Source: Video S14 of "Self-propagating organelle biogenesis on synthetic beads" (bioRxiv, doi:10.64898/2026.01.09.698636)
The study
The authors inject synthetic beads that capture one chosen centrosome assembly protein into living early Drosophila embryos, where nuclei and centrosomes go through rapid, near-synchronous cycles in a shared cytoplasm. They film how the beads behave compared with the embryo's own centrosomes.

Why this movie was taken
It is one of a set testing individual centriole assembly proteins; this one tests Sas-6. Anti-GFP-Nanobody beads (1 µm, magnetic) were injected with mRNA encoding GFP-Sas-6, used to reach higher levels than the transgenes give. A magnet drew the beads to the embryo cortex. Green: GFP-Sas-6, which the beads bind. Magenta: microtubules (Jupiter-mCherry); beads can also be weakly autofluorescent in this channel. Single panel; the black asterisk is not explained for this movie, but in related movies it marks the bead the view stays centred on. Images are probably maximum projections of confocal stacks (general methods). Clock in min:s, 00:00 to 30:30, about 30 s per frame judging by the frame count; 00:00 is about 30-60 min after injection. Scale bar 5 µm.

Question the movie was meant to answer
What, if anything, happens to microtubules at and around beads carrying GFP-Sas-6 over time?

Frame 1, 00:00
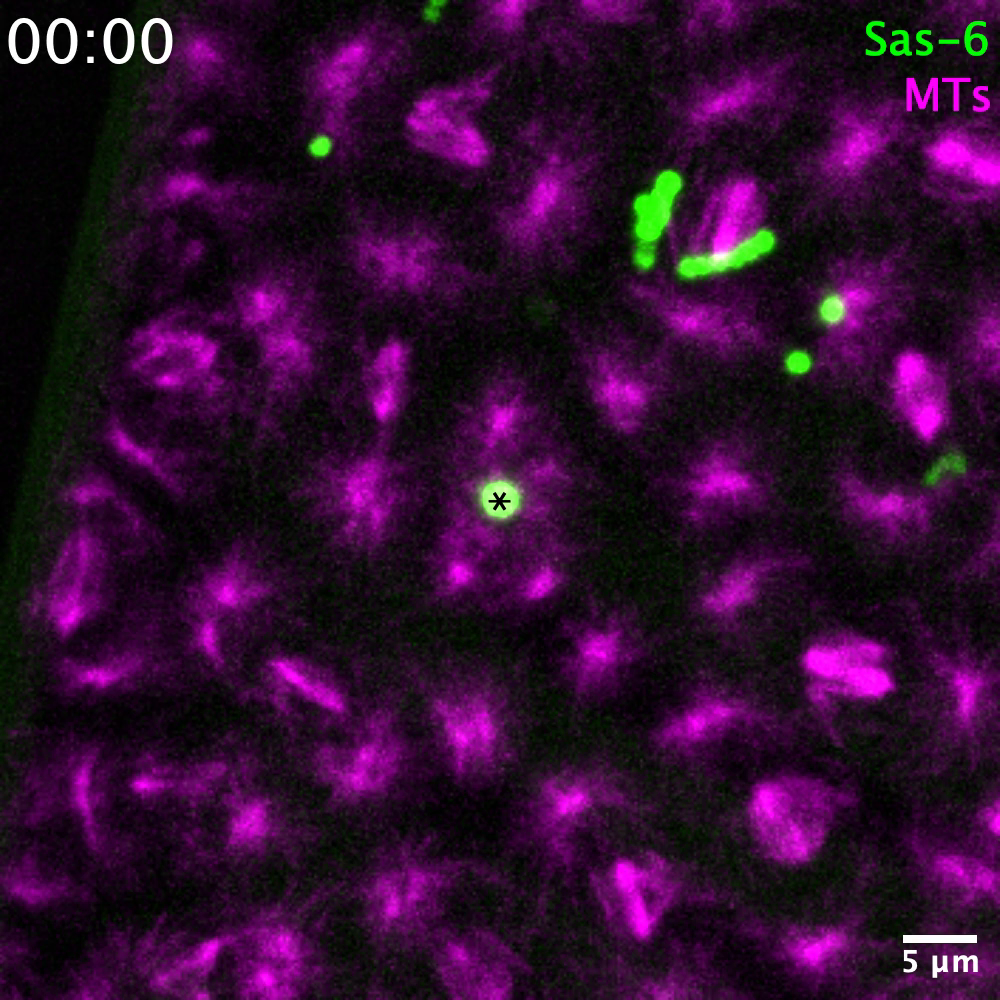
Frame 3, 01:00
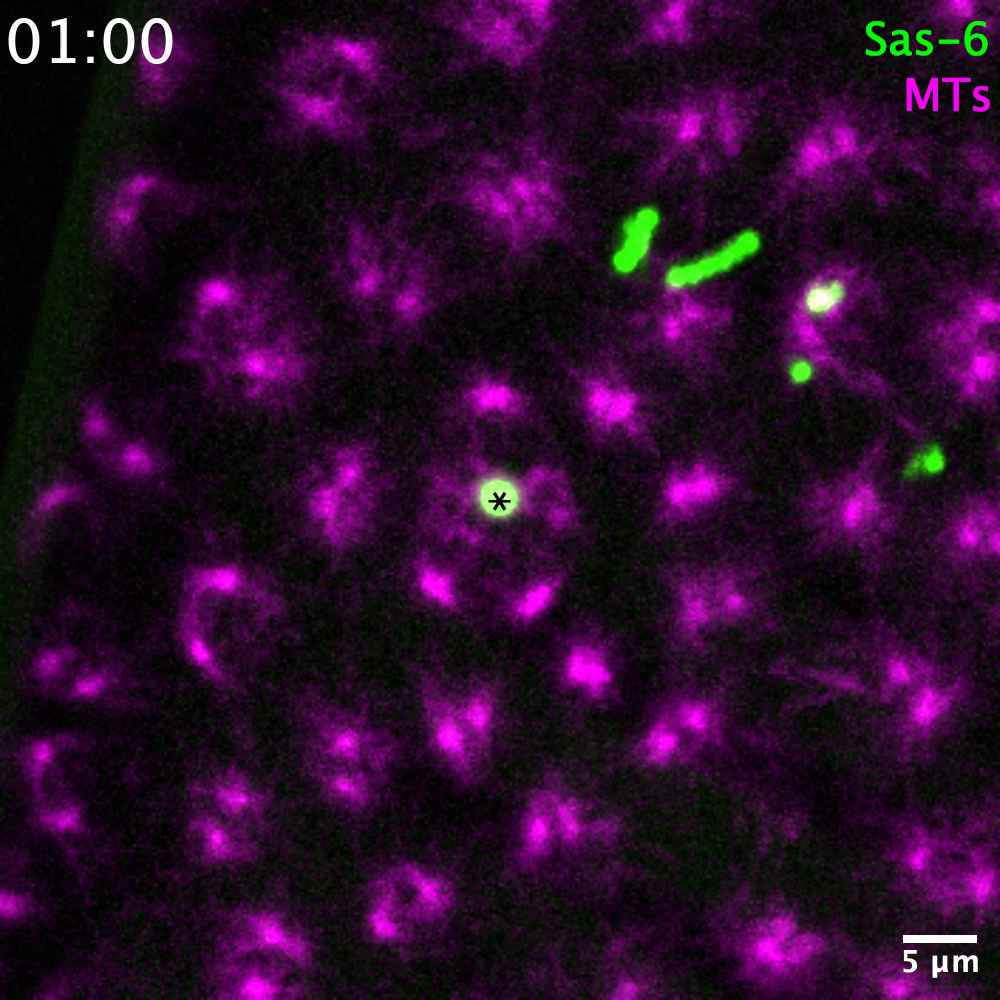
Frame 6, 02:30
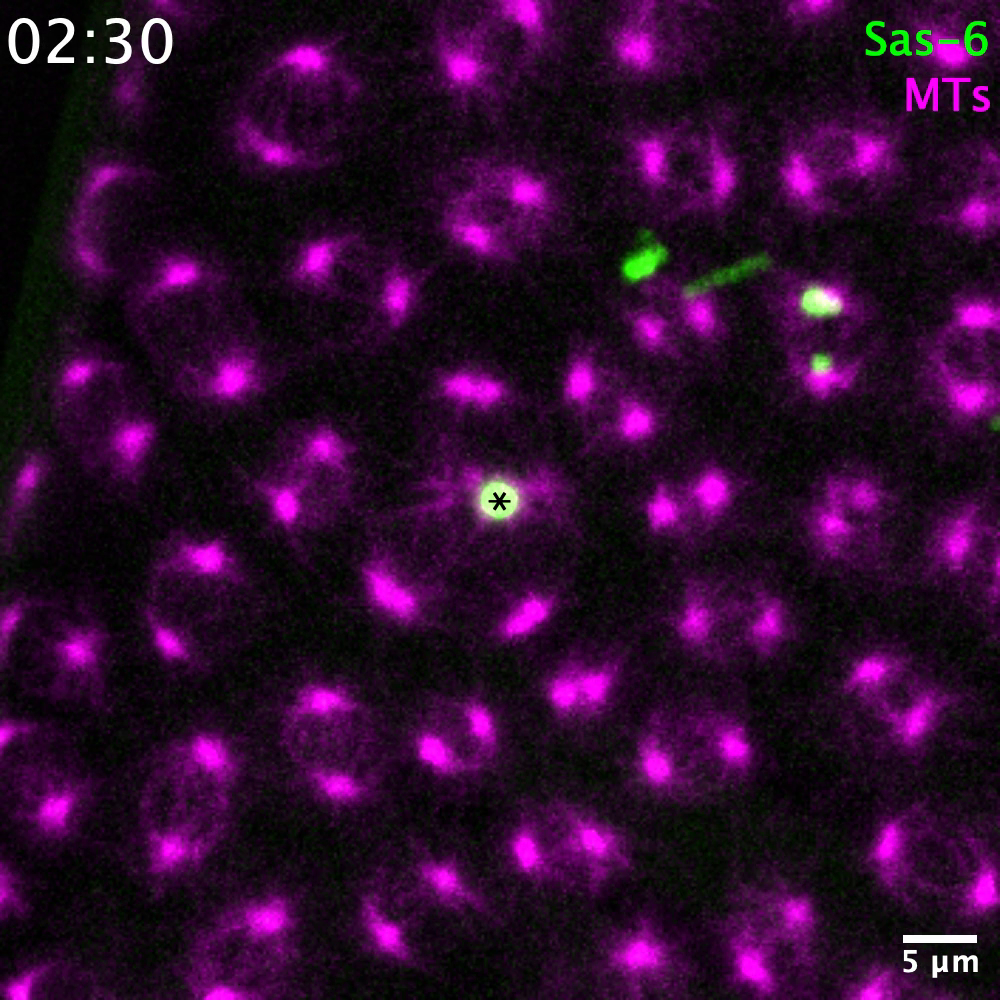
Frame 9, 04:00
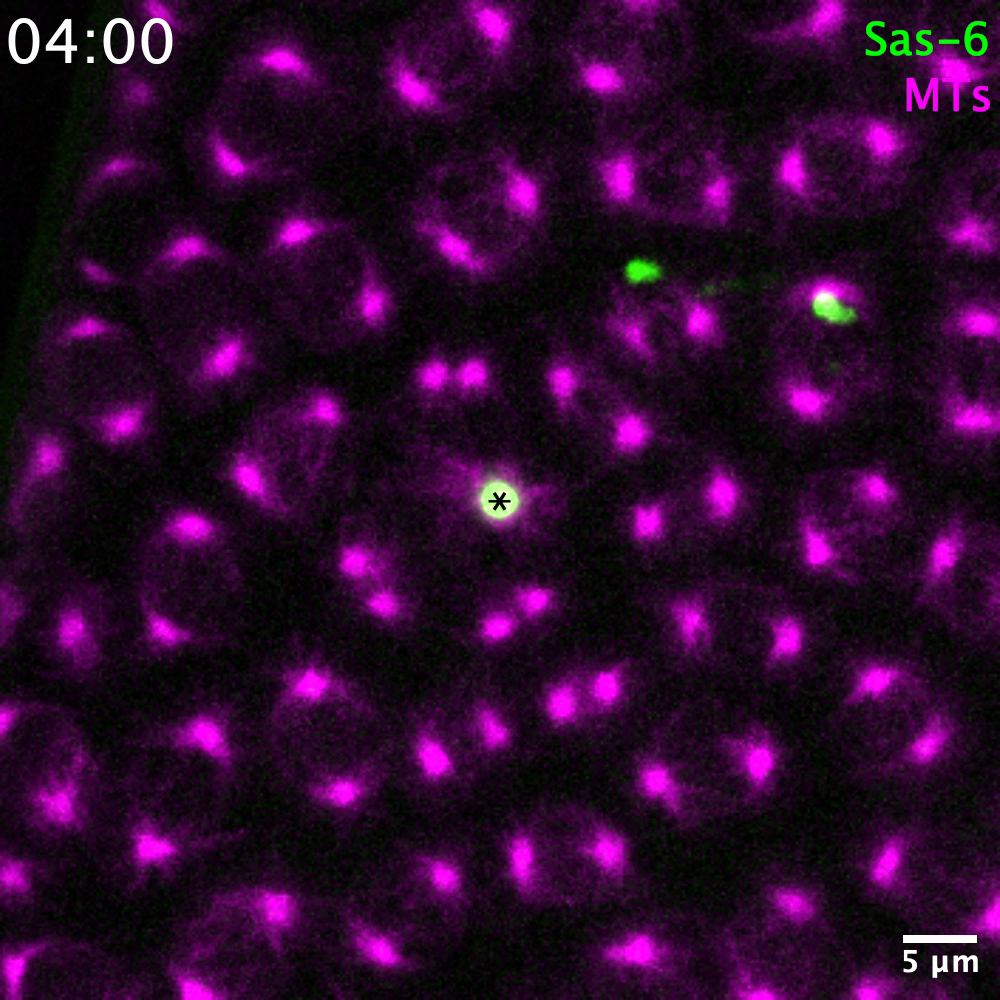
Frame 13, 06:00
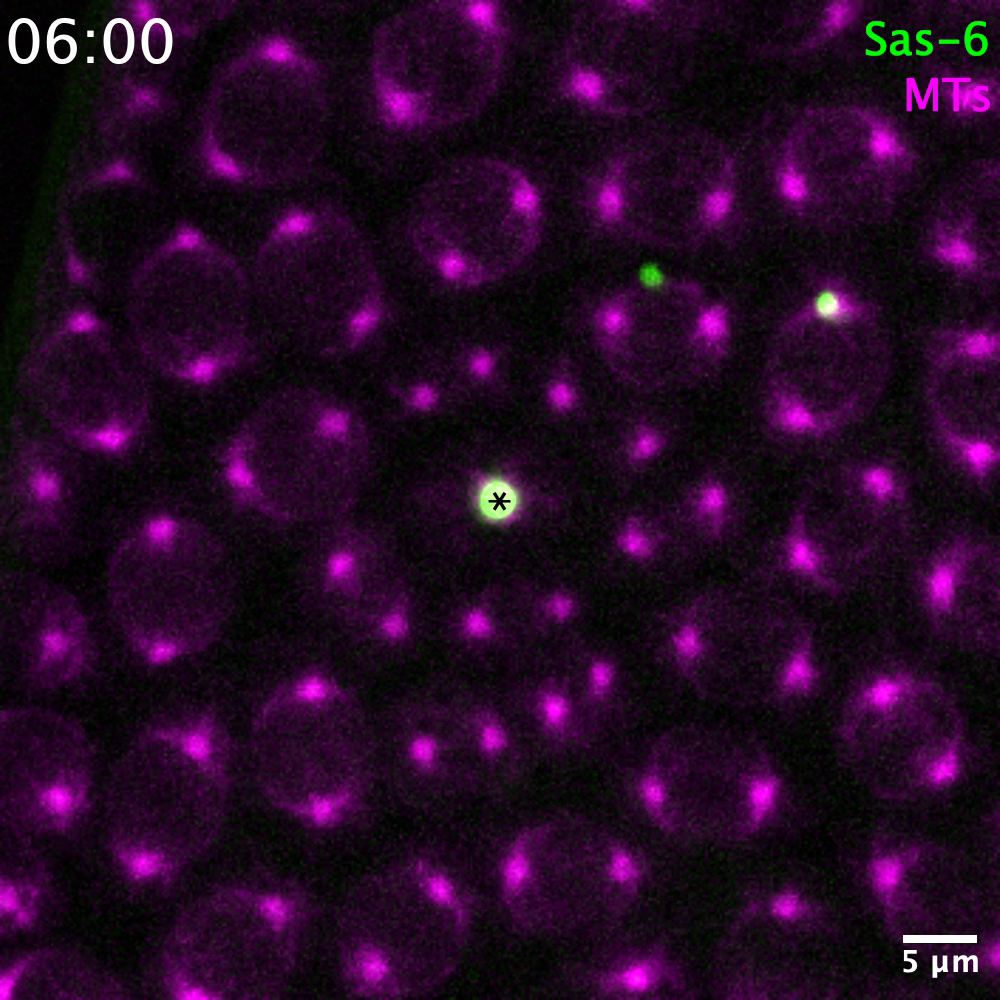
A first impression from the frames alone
Bead microtubule array switches on at mitotic exit and off by mitosis, opposite in phase to native spindle poles. Seen: the array is present in early interphase (02:30-04:00) and fades to a tight halo by 06:00-10:00. It regrows from 11:00-12:30, fades again by 23:30 and starts to regrow from 29:00. Native poles brighten sharply at mitotic entry, when the bead is silent. GFP-Sas-6 stays on the bead throughout, so the switch is not gain or loss of Sas-6. Inference: the bead may support an interphase type of microtubule organisation (low Cdk1) without the mitotic strengthening of pericentriolar material. It may also follow the general cytoplasmic microtubule state, since the free centrosomes follow the same rhythm. What the bead recruits is unknown.

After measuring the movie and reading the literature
Bead microtubule halo follows the embryo's cell cycle
The microtubule cloud around one bead carrying the centriole protein Sas-6 grew after each of two divisions and shrank at mitosis, but the free centrosome-like bodies beside it did the same, and the paper and two earlier papers already report this rhythm for similar beads or particles.

All nuclei and centrosomes of the syncytial fly embryo share one cytoplasm and cycle almost together. The first reader saw that the microtubule array on a bead carrying GFP-Sas-6 appears after mitosis and goes by the next, and set this against spindle poles, which brighten as the bead goes dark.

The cycle is real on that bead: signal in a fixed ring falls from about 50 in early interphase to 10 at metaphase, returns to 62, falls to 2-4 in the second mitosis and rises again from 29:00. Interphase crops show fibres, mitotic crops a tight halo. Drift, repeated frames and bleaching do not explain it. It rests on one bead: the only other Sas-6 bead that could be compared had no array, in line with the paper's 16.7% positive beads.

The contrast with native centrosomes misleads. Distant centrosomes are bright in interphase too, dip just before mitosis, then brighten as a spindle forms on them; correlation with the bead is weak. The fair comparison is with centrosomes or centrosome-like particles without chromosomes. Those around the bead fade and recover with it (Spearman 0.89-0.95). So the bead behaves like its chromatin-free neighbours. That chromatin brightens the poles is established knowledge, untested here; what drives the bead is also untested.

The pattern repeats with other baits. All 32 comparable tracks of Ana2, Ana1 and Sas-4 beads have more microtubules in interphase than in mitosis, 23 of them by a strict rule. Plk4 beads split 3 of 6, with 1 strict. One Asl-ΔPlk4 cluster, which sheds no particles, cycles; the Asl-WT cluster could not be measured. Against a perfectly common rhythm, Sas-4 beads begin to rise before the spindle is gone.

The paper has said as much. Figure S8 reports long interphase and short mitotic arrays on Sas-6/Ana2 and Spd-2 beads, like endogenous centrosomes; Figure 2E shows Spd-2 falling on beads and centrosomes together; the text says Asl beads cycle in synchrony. Figure S12 shows what Sas-6 beads recruit. Earlier papers found the same synchrony for Sas-6/Ana2 particles and Spd-2 beads, and an early decline of Polo and Spd-2 at native centrosomes. Only the time course for Sas-6 alone is unplotted.

One weak lead remains: the bead's outer array half-falls at 18:30, that of free centrosomes at 22:00 (one bead, one cycle). Aligning many beads and free centrosomes to nuclear envelope breakdown, with Spd-2 and Polo imaged together, would settle it.

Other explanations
1) Bead-specific interphase-only organiser lacking mitotic PCM strengthening (the first reader's lead inference). For: bead dim in mitosis. Against: free centrosomes behave alike; Sas-6/Ana2 beads can form spindle poles (Figs 3F, 5A). Not tested: PCM on this bead. About 0.05. 
2) Autofluorescence, bleed-through or neighbours. For: halo persists in the first mitosis; S1 beads read up to 33-43 at times, with centrosomes close by. Against: fibres seen; green steady while magenta rises and falls; sector-wise 25th percentile gives the same cycle; only 1/6 Plk4 tracks cycle strictly. About 0.04. 
3) Bleaching or focus drift only. Against: recovery to 86 at 14:30. About 0.01; may add to the weak late signal. 
4) An extra timing difference on top of the common cycle: bead array half-falls at 18:30 (outer) and 20:30 (inner), free centrosomes at 22:00. Geometry, crowding or CLiPs leaving the bead could give this; n = 1. About 0.1 as a real effect; it can coexist with the main explanation.

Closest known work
Nearest: PMC7328145 (opened): Sas-6/Ana2 particles injected into Jupiter-mCherry embryos make asters that change in synchrony with endogenous centrosomes through S and M phases. Same rhythm and marker; particles of two proteins, not beads with Sas-6 alone. 
PMC11804907 (opened): microtubules on Spd-2 beads cycle in synchrony with endogenous centrosomes (movie S6). Same bead method, different bait. 
PMC9156973 (opened): centrosomal Polo and Spd-2 peak in mid-late S-phase and decline well before nuclear envelope breakdown. Native centrosomes, not beads. 
PMC10911390 and PMC9910410 (search results only, not opened): nucleus-free asters in Drosophila. 
Left as new: only that one bead with GFP-Sas-6 mRNA, with no added Ana2, follows the known rule.

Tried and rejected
First blob detector mixed noise with centrosomes (near-body values unstable before 05:00; meaningless); replaced by a prominence filter, still unreliable for S10 and S11 centrosomes. Strict anti-phase with spindle poles tested and rejected. Centrosome cores partly clipped at frames 6-10, so rings were used. One tracking run crashed and was repeated; some tracks may be fragments of one bead, so track counts are upper limits for beads. Asl-WT beads in S16 look cyclic by eye, but the band measurement did not show it; claim dropped.

